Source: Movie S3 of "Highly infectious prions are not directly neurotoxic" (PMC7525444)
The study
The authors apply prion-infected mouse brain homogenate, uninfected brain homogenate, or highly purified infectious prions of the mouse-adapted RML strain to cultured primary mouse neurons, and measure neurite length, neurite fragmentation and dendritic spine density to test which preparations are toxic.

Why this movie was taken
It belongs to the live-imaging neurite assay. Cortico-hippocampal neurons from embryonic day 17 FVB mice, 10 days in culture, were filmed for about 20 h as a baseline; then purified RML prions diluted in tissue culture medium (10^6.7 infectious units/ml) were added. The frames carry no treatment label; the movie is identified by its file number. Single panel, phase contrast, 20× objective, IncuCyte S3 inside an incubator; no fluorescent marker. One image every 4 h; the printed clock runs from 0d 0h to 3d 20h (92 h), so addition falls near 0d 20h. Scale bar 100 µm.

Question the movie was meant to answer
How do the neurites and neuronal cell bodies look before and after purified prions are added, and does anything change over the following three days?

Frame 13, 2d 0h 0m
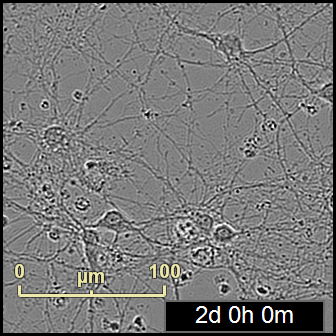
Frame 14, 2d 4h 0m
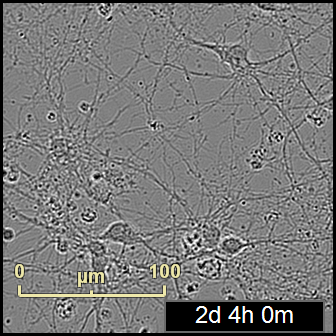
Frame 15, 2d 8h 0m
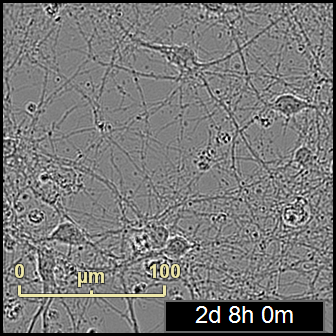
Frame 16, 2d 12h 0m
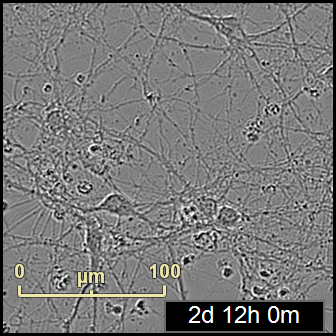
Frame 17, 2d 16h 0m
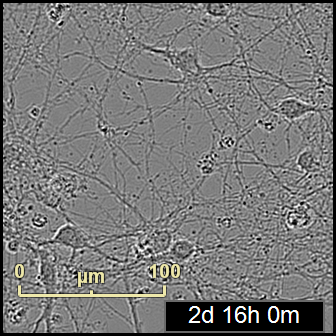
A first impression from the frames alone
Scattered granules around a dead cell regather into a discrete rounded body as the dense speck disappears. Seen: at 2d 0h a dense speck lies beside a spreading fan of granules; the speck is still there at 2d 12h and gone at 2d 16h. From about 2d 16h to 3d 0h the granules form a more coherent oval body that stays to the end. Passive debris should disperse or stay put rather than gather. Known: microglia and astrocytes in neuronal cultures can engulf corpses. Inference: the vacuolated partner may be a living phagocyte that spread, took up the condensed remnant and rounded again, rather than a second dying cell as first read. Focus could sharpen the outline.

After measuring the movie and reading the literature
Dead-cell speck vanishes; nearby granules become still
In one spot of a mouse neuron culture a dark dead-cell speck disappeared within four hours and the shifting granules beside it then became a fixed oval about 15 µm long, but they did not measurably draw together and nothing shows that another cell ate the speck.

One event was examined. Two tests that the original claim needs came out against it: the granules do not draw together more than ordinary patches of this field, and no enclosing membrane can be told from random texture. A third, identifying the cell and proving uptake, cannot be done in unlabelled images taken every four hours.

What is seen. With frames aligned to fixed surroundings, a neighbouring corpse held its place within one pixel. Beside it the speck is very dark from 2d 0h to 2d 12h and gone at 2d 16h for good, while the corpse keeps its contrast. It is the only sudden, lasting loss among 8 dark bodies in the movie. The granules shift more than most of the field until about 3d 0h, then become one of its steadiest patches, holding the same oval pattern to the end, about 15 by 10 µm by eye.

What is not seen is regathering. Spread fell 4.7% and area 3.3%, ranking at the 14th and 6th percentile of same-sized patches; in a larger box the changes were -2.5% and +0.3%. From its peak the spread fell 8%, less than an artificial 20% shrink that the measure detects. Mild compaction remains possible.

Which cause? The settled oval is as still as four of seven corpses and stiller than all four living cell bodies measured. That favours inert remains. It is not proof: three corpses scored as low as living cells, and my labels are by eye. The 30 hours of earlier movement and the missing speck leave uptake by glia open. I put inert remains at about 60% and glial uptake at about 25%. The reader's specific story, that the vacuolated neighbour spread, ate and rounded, fits poorly, because its lower edge stays put about 10 µm from the oval, though that edge does weaken late.

Elsewhere, the sequence recurred in 0 of 5 movies, but only S1 and S6 could be tested. No prion effect can be inferred.

The paper does not report it. All five figures and three SI figures were viewed; they show neurite, spine and titre measures, and Fig. S3 some phase stills. The text does not describe glia or debris. Nearest is PMC3312890, where astrocytes collect and store corpses in embryonic cortical culture; PMC4768090 shows label-free microglial uptake. Nothing new is established here. Iba1 and GFAP staining with a corpse dye and minute-scale imaging would decide the mechanism.

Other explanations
1. Uptake by a glial cell whose granular cytoplasm is the fan or oval: about 25%. For: shifting texture before the loss; speck beside granules; granular, often vacuolated look described for microglia (PMC4768090); Methods state no glia-removal step. Against: no approach or cup seen at 4 h sampling, no rim above null, stillness outside the range of 4 of 4 living somata, microglia described as very motile. A sedentary astrocyte is not excluded.
2. The reader's version, that the vacuolated partner spread, ate the remnant and rounded again: about 8%. Against: its scalloped lower edge stays within about 1 px from f9 to f24 while the oval lies roughly 10 µm up and right. In its favour, the edge match weakens to 0.48-0.59 by f20-24, so the partner does alter.
3. Focus or registration: about 7%. Could sharpen the outline; does not explain local speck loss beside an unchanged corpse.
4. Prion effect: not tested; one event, and no untreated (medium-only) movie supplied.

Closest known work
Nearest: PMC3312890 (opened): time-lapse of mouse embryonic cortical cultures; astrocytes drag corpses to the cell body, engulf them and store rather than degrade them. Same: corpse and debris in embryonic cortical culture. Differs: scratch injury, identified cells, uptake proved by confocal/EM. PMC4768090 (opened): label-free time-lapse of neurons, astrocytes and microglia; microglia phagocytose an apoptotic neuron. Differs: ptychography, frames every 6 min, motile phagocyte. PMC13506744, PMC3398896, PMC11601909, PMC8304827: search results only, not opened. Left as new: nothing established; only the setting (purified-prion assay) if uptake were proved.

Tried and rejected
Whole-frame phase correlation (locked on overlay). Fourier registration with local-SD detector missed the known event, so its counts are discarded. Blurred registration of S2, S4, S5: no bodies passed threshold; not counted as absence. Ellipse-rim search did not beat the null. Search for a displaced speck: no convincing match. Gathering versus field-wide null: not unusual in spread.

